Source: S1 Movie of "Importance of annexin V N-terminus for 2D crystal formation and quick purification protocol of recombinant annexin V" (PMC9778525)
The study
Annexin V is a protein that binds negatively charged phospholipid in the presence of calcium, forms trimers, and can assemble into 2D crystals. In the known p6 (six-fold) lattice (unit cell a = b = 17.7 nm), additional "non-p6" trimers can sit in the gaps between the lattice-forming trimers. The authors use high-speed atomic force microscopy (HS-AFM) to examine crystals made from different recombinant preparations.

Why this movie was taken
It shows human annexin V made in E. coli with 19 extra N-terminal residues, including a 6×His tag and an enterokinase site. The protein (1 µM) was added to a supported lipid bilayer (DOPC:DOPS:biotinyl-DOPE 7:2:1) on mica with 2 mM calcium and imaged in solution in tapping mode. No cells or fluorescent markers are present; the colour scale shows surface height (by AFM convention, brighter is higher). Single panel, 100 × 100 nm, 0.5 s per frame, 40 s in total, clock in seconds at top left, played at 4× speed.

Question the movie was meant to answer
How complete is the lattice formed by this tagged protein, and does its arrangement change over time?

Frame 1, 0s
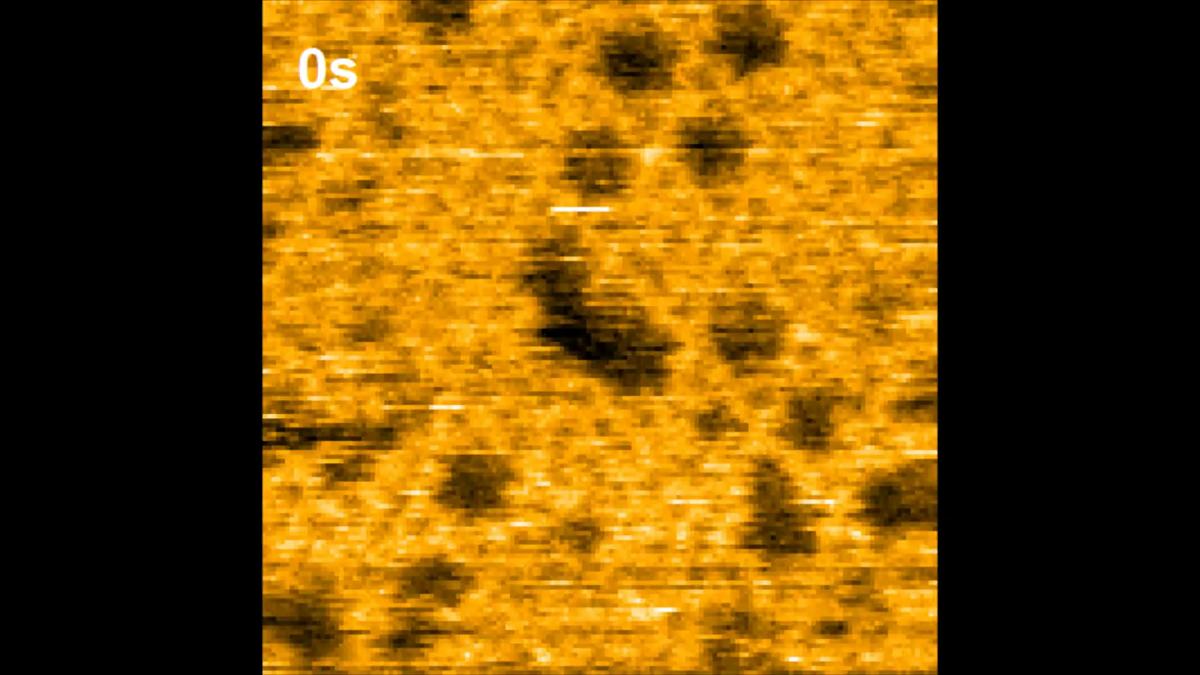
Annexin V is a soluble protein that docks on negatively charged lipid, here the DOPS in a mica-supported bilayer. Calcium bridges its convex face to the phosphoserine headgroups. Bound monomers join into trimers, and in the p6 crystal the trimers link into a honeycomb, leaving a gap at each six-fold axis that an extra non-p6 trimer can occupy. That occupant is known to be held less tightly than the lattice trimers. The experiment asks whether protein carrying 19 extra N-terminal residues still builds and fills this lattice, and whether trimers come, go or shift. In related annexin structures the N-terminus lies on the face away from the membrane, so the tag probably faces the solution.

At the start, annexin already covers most of the bilayer as a raised layer, broken by many low pits. Single trimers are not clearly resolved. Several pits near the top are about 10 nm wide and sit roughly 17 nm from their neighbours, close to the 17.7 nm p6 repeat, so they are probably empty non-p6 sites in an otherwise ordered lattice. The long central void likely joins two such sites, perhaps where a lattice trimer between them is missing. Fainter depressions could be sites whose trimer is mobile or only briefly present. One frame cannot separate these possibilities.

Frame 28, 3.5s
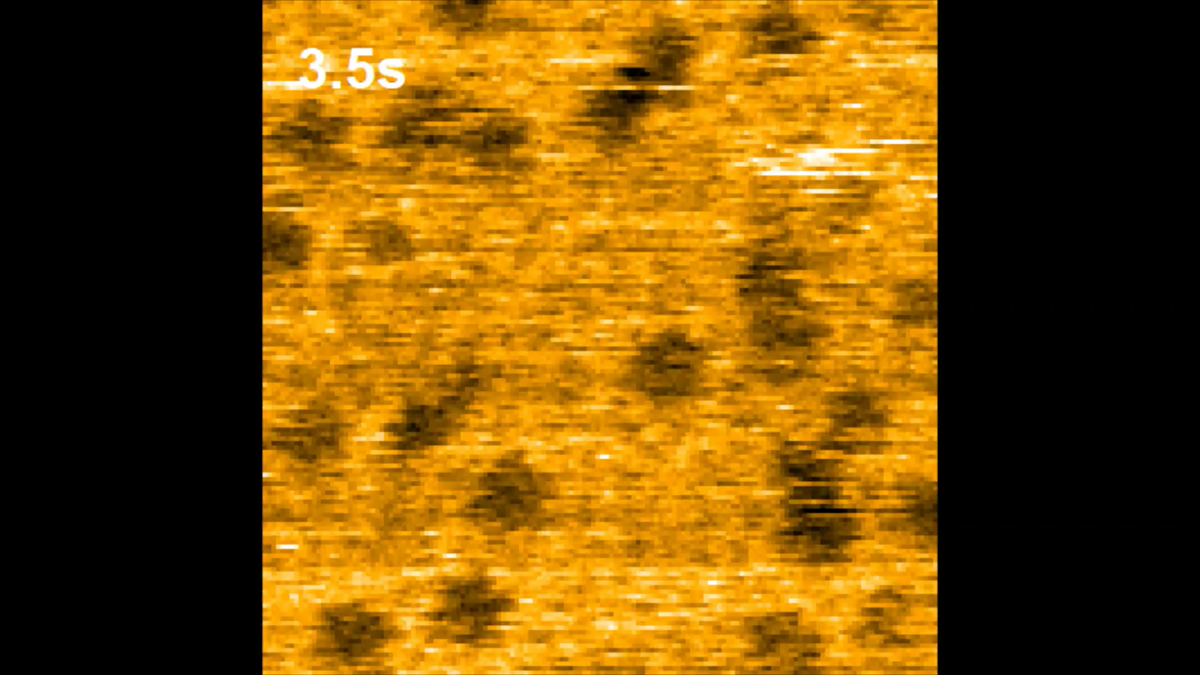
The tagged annexin lattice is rearranging locally within seconds. The large central void shifts sideways from about 1 s, links to the neighbouring pit by 1.5 s, and by 2.5 s lies about 30 nm away, joining pits toward the lower right, while protein refills most of its old position. By 3 s it has turned upward along the next pair of sites, and by 3.5 s only shorter, shallower gaps remain. The round pits at lower left mostly keep their places apart from a common drift of about 5 nm, so the void's movement is real.

This supports the missing-trimer reading: at each step the void's middle falls on a lattice-trimer position, some 10–20 nm from the last one. A neighbouring trimer probably slides into the vacancy and leaves one behind it, so the defect migrates without much net gain of protein. Unbinding and fresh binding, or nudging by the tip, could look the same. Near the top, four separate pits persisted to 2.5 s, streaks joined them at 3 s, and by 3.5 s one elongated gap had formed while others had filled, suggesting rearrangement there too. Single hops are not resolved.

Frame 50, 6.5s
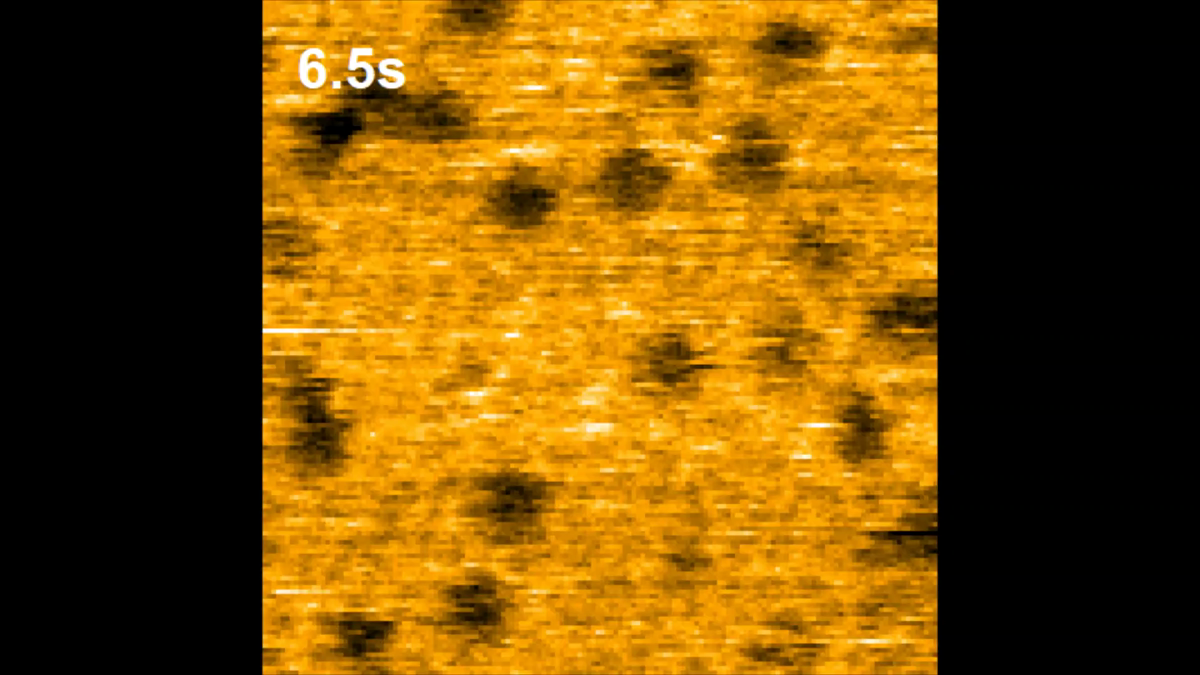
The annexin lattice keeps its framework while its gaps change partners within a second or so. By 6.5s five pits near the top form two offset rows with about 16–19 nm between neighbours, the six-fold spacing expected for empty non-p6 sites, so the 3.5s elongated gap there has resolved without lasting disorder. The pits at the centre and lower left hold their lattice positions, although one fades and recovers twice, perhaps through brief occupancy by a trimer.

Defects remain mobile. At left, a six-fold site fills by 4s just as a lobe opens about 10 nm away, where a lattice trimer belongs, so that trimer probably slid into the empty site. The lobe is refilled by 5.5s while the site stays occupied, so a trimer was probably gained. At upper left, linked gaps re-separate by 5.5s, then a deep arched void forms by 6s and persists. A lattice trimer borders three six-fold sites, so its loss could join them this way. At lower right, the void shrinks to one pit by 4.5s, then that site fills by 6.5s as a gap opens beside it. Sliding and exchange with solution remain indistinguishable.

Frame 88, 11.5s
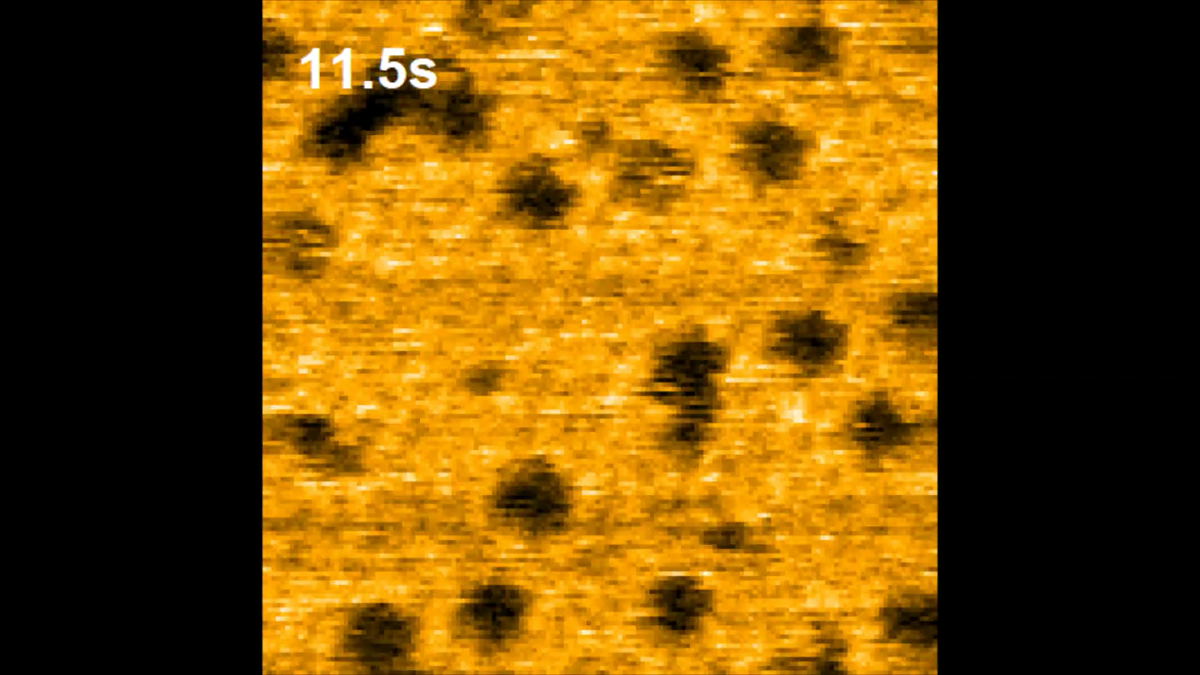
The tagged annexin lattice keeps its overall order while vacancies open and change place over seconds. The site right of centre, faint until 7s, empties by 7.5–8s and stays open, as expected if its non-p6 trimer left. Closer to the bottom edge, streaky, unstable contrast at 8s precedes a pit that is open from 8.5s to 10.5s. By 11s that pit has filled, and a new one lies about 10 nm away. That is the distance from a six-fold site to a neighbouring lattice trimer (17.7/√3 nm), so a lattice trimer probably slid into the empty site. Loss and refilling from solution could look the same.

The central pit elongates from 9.5s and has a second lobe about 10 nm away by 10.5–11s, again suggesting a lost or displaced lattice trimer. The arched upper-left void persists, so not every defect heals quickly. One upper site alternates between a pit and a shallow ring with a raised middle, perhaps a loosely held, moving trimer.

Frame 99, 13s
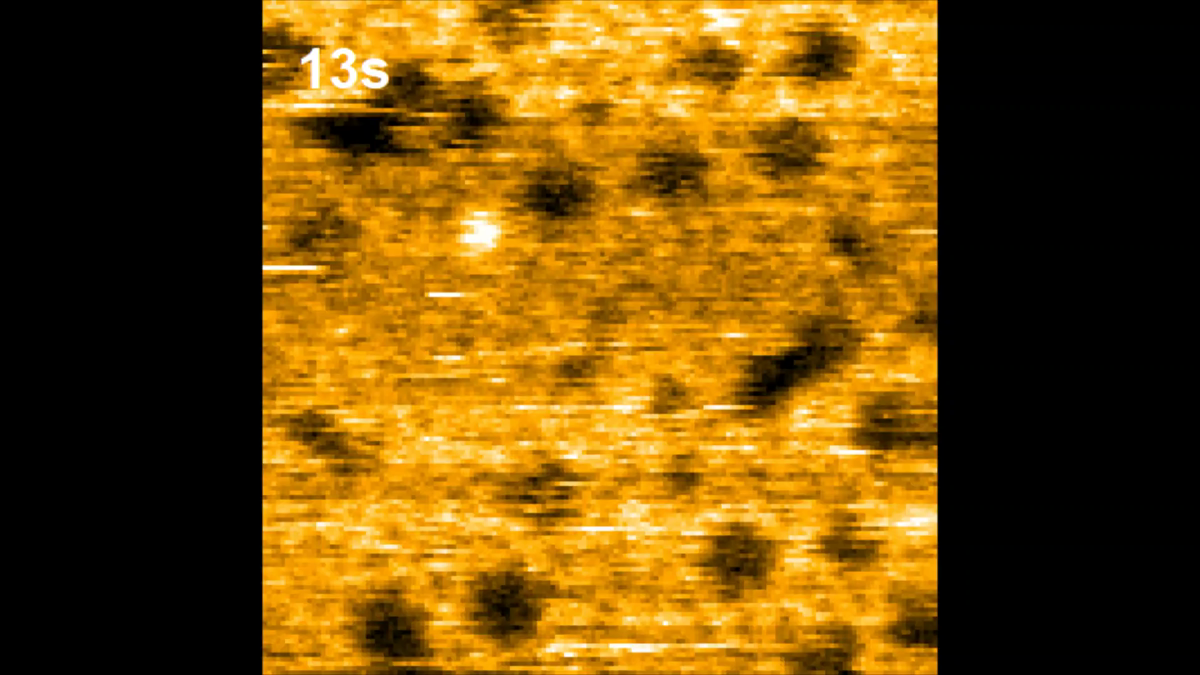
The tagged annexin lattice shows its clearest sign yet that trimers can step out of place and back. The pit that had shifted about 10 nm near the bottom edge refills by 12s, while the six-fold site it came from reopens and stays open. This exact reversal fits a lattice trimer slipping into the empty non-p6 site and returning, better than two unrelated exchanges with solution.

The central two-lobed void survives to 12s but has largely closed by 12.5s. By 13s a lobe has opened about 10 nm from the right-of-centre six-fold site, joining it as one elongated gap. The missing-trimer defect has thus probably moved to an adjacent lattice position. Closing both old lobes while opening one also suggests a trimer was gained there.

Non-p6 sites also change: the ring-like upper site becomes a clear pit, its neighbour looks ring-like only at 12s, and the left-of-centre pit partly fills from 12.5s. The upper-left void persists, and at 13s a small raised spot appears on the lattice below it, probably protein lying above the crystal. Streaks at 13s make small height changes less certain.

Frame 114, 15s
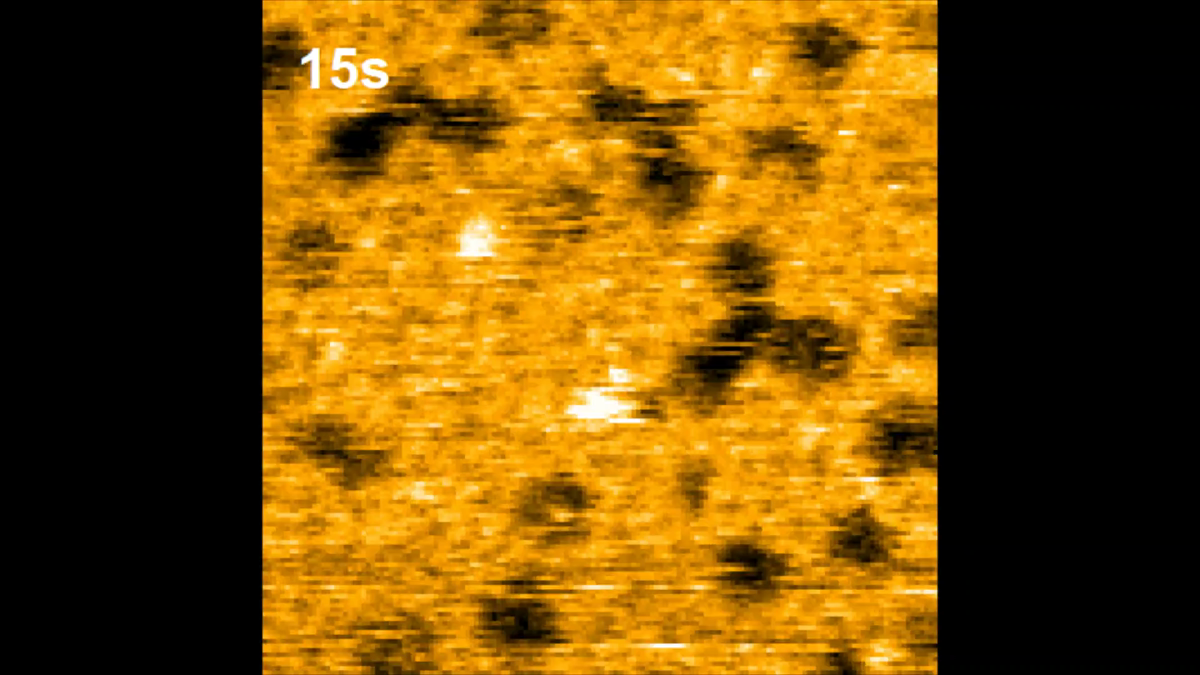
The tagged annexin lattice goes through its fastest rearrangement so far, in the region from the upper right to right of centre. The elongated gap from 13s separates into two pits about 18 nm apart by 13.5s, so the displaced lattice trimer was probably replaced. By 14s the right-hand pit has filled again while a lobe reopens about 10 nm from it, a second likely slip into an empty site, and a void over 20 nm long opens above. By 14.5s the void is broken up and both lower pits have nearly filled. Some pit edges cut off abruptly along a scan line, so trimers probably moved within a single 0.5 s scan.

By 15s a three-armed void joins three six-fold sites about 17 nm apart, the shape expected when one lattice trimer is missing between three empty non-p6 sites. This is the best support yet for the missing-trimer reading. A second, angled void has opened nearer the top, so defects probably redistributed, although tip-assisted loss and rebinding remain possible.

Elsewhere, the lower-left pit becomes shallow by 14s, and the pit beside the raised spot at upper left nearly fills by 15s, probably by non-p6 trimers. The raised spot stays put, and a second appears near the centre at 15s. The upper-left void persists.

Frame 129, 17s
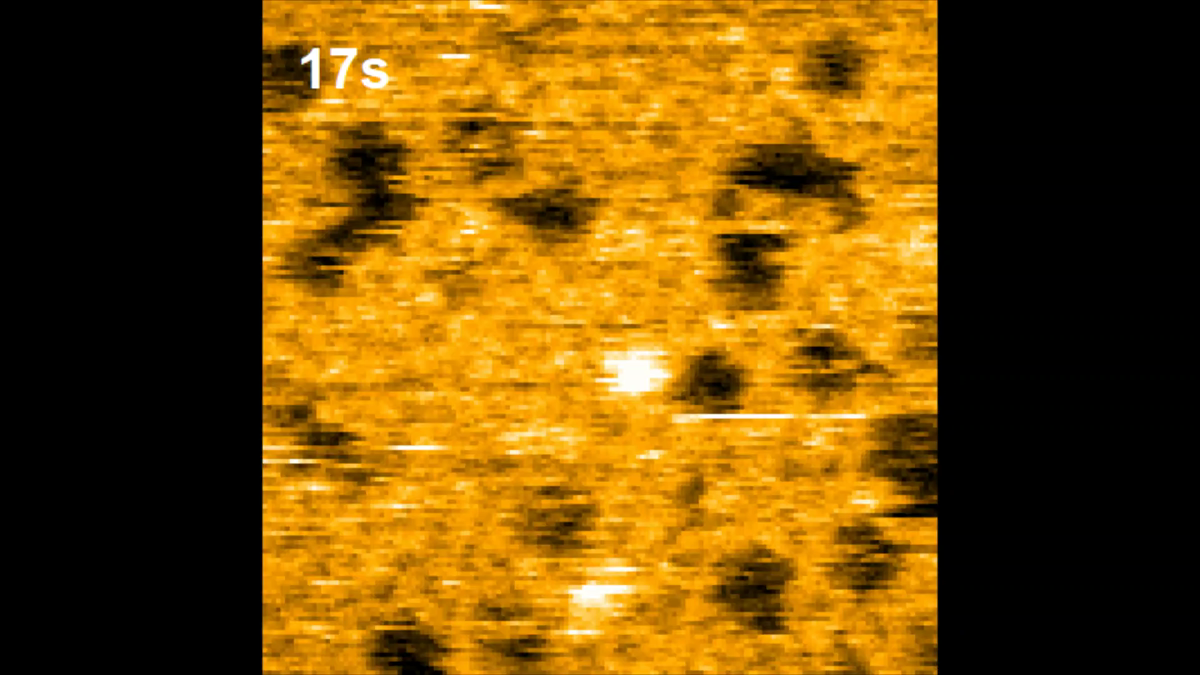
The tagged annexin lattice both repairs and redistributes its defects within about two seconds. The three-armed void right of centre is gone by 15.5s, when an elongated gap opens farther right. By 16s two separate pits about 17 nm apart remain, so the missing lattice trimer was probably replaced and the vacancy passed on before closing. The long-lived upper-left void also proves mobile: it breaks up at 15.5s, re-forms by 16s, and by 17s runs down and left toward another site. Streaky gaps cross the upper lattice at 16.5s, then a new void opens at upper right as the upper-centre pit fills, suggesting trimers moved during single scans.

Near the bottom, one non-p6 site empties by 16.5s beside an open neighbour 18 nm away, which mostly fills by 17s. Since both were empty in between, separate exchange fits better than a direct hop.

Raised patches, about 6–15 nm across, come and go above the lattice. The upper-left one, in place since 13s, grows at 16.5s and is gone by 17s; the central one swells by 15.5–16s and shifts several nanometres; a third forms near the bottom by 17s. They are probably loosely held protein, perhaps displaced annexin, though tip-dragged aggregates are possible.

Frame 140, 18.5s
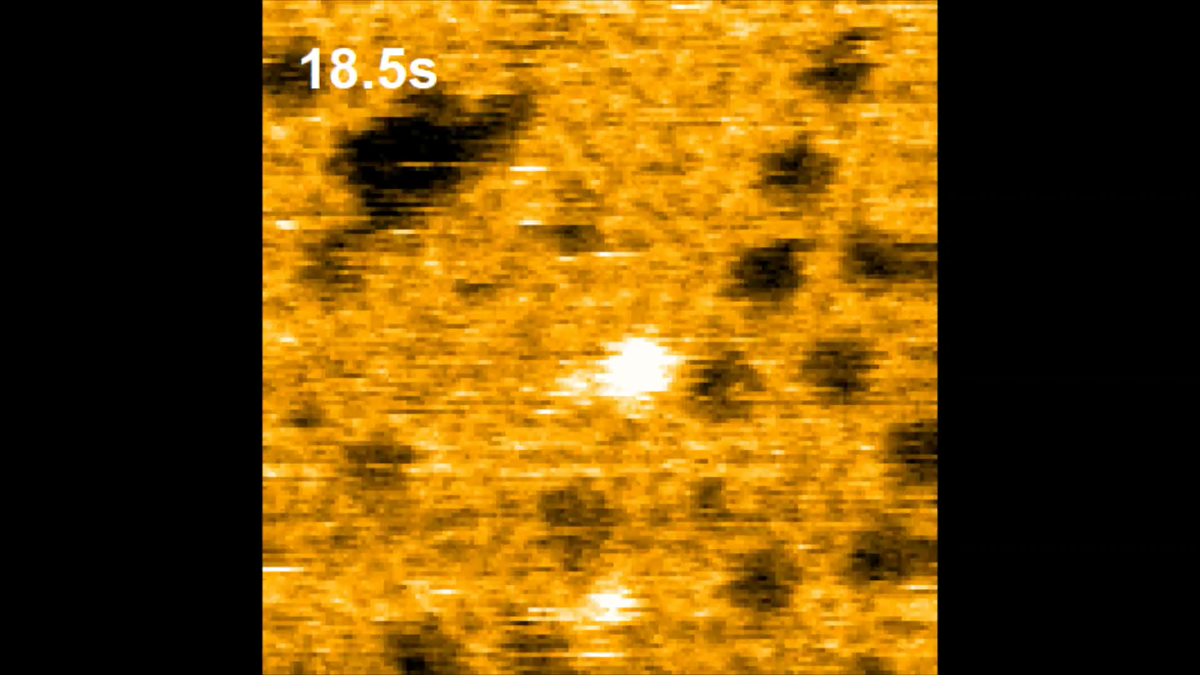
The tagged annexin lattice heals its upper voids briefly while losing protein at its right edge, then opens its widest void so far. At upper right, the long gap of 17s becomes a diagonal void by 17.5s. By 18s it has resolved into three pits 15–18 nm apart that persist to 18.5s, as expected if the missing lattice trimer between three empty non-p6 sites was replaced. The upper-left void also splits into lattice-spaced pits by 18s. At the right edge, a gap already widening at 17s spans about 40 nm by 18s and re-separates into two pits by 18.5s; the edge of the scan cuts it off, so its full size is unknown.

At 18.5s two of the upper-left pits, about 17 nm apart, merge into a deep void nearly 30 nm long. Its broad body suggests that more than one lattice trimer is missing, letting the tip reach nearer the bilayer. The pit just beyond it partly fills, perhaps with a displaced trimer. Such rapid closing and reopening is hard to explain by one sliding vacancy alone; exchange with solution, movement from outside the field or tip-assisted removal could contribute. The raised patch near the centre persists at nearly the same place, so it is probably held there.

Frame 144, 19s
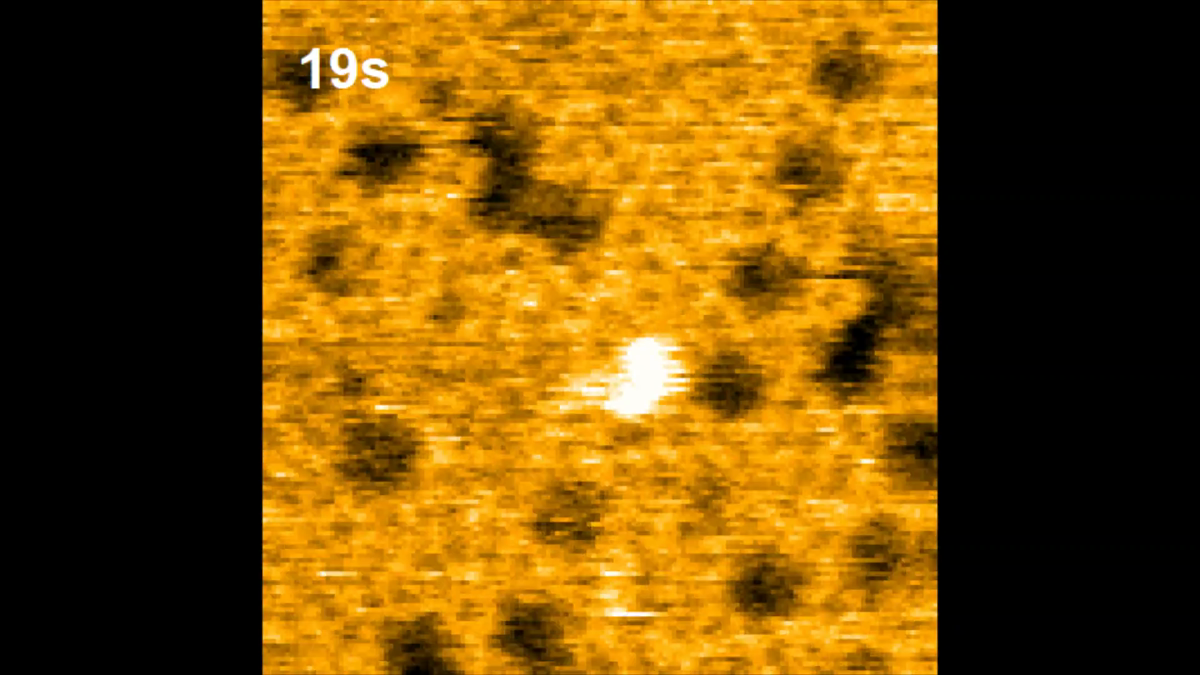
The tagged annexin lattice largely repairs its widest void within one 0.5 s scan while a lattice trimer is probably lost elsewhere. At upper left, raised protein again separates two pits about 17 nm apart, so the lattice position between them has been refilled. The right-hand pit now joins a shallower site about 16 nm away through a bent gap. The bend lies roughly 10 nm from the middle of the old void, one lattice-trimer spacing, so a trimer probably slid into the hole and left the vacancy behind it. Because the void also shrank, protein was probably gained too. The shallower end could be a mobile trimer averaged by the tip.

Near the right edge, two pits about 17 nm apart merge into a deep gap, as expected if the lattice trimer between them left. Two lower-left sites also become clearer pits, suggesting non-p6 trimers departed. The lower raised patch fades to streaks, whereas the central patch stays.

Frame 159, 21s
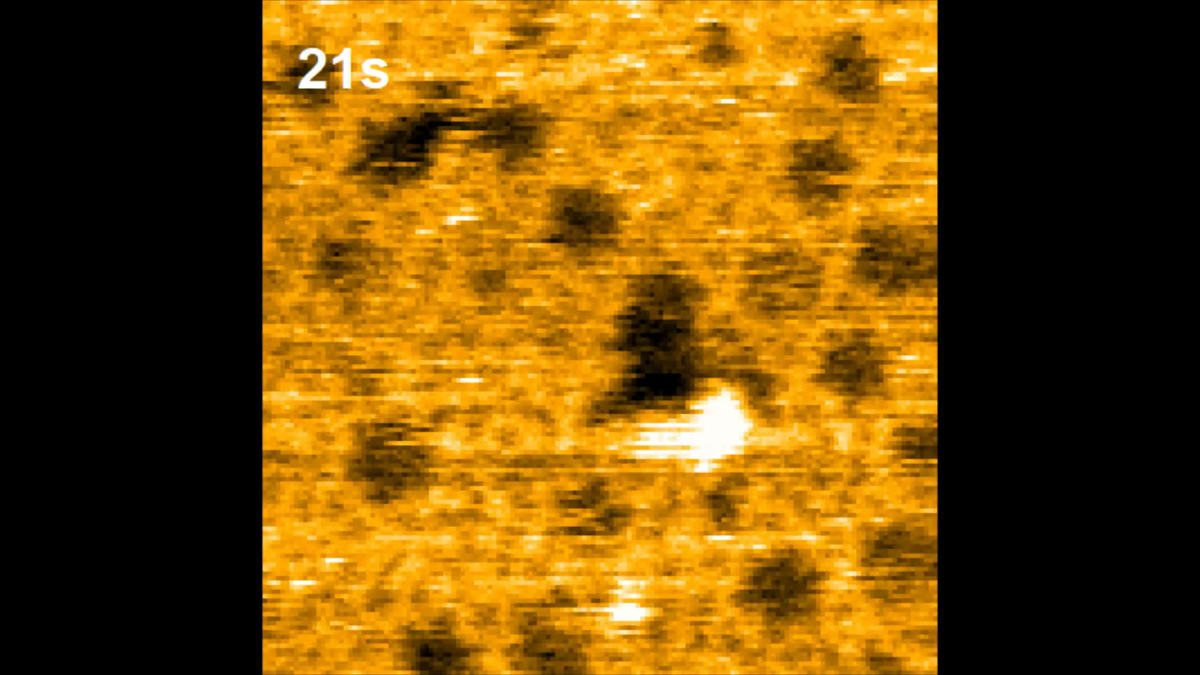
The tagged annexin lattice closes one defect, moves another and opens a deep new void beside wandering raised protein. Near the right edge, the deep gap breaks away from its upper site and joins the edge site by 19.5s. Separate pits return by 20s, so the vacancy probably moved one lattice position before being refilled. At upper left, the bent gap separates by 20.5s, while the two leftward sites stay linked from 20s, again consistent with a neighbouring lattice trimer sliding over.

The central raised patch is not firmly held, as I suggested earlier: it moves about 16 nm upward by 20.5s, exposing a faint pit, then over 20 nm back down by 21s. A void about 20 nm long then links two sites it had covered, probably because a lattice trimer between them was lost. The patch may be displaced annexin or a tip-dragged aggregate that helped remove it. The right-of-centre pit meanwhile nearly fills, perhaps with a relocated trimer, though the patch may partly cover it.

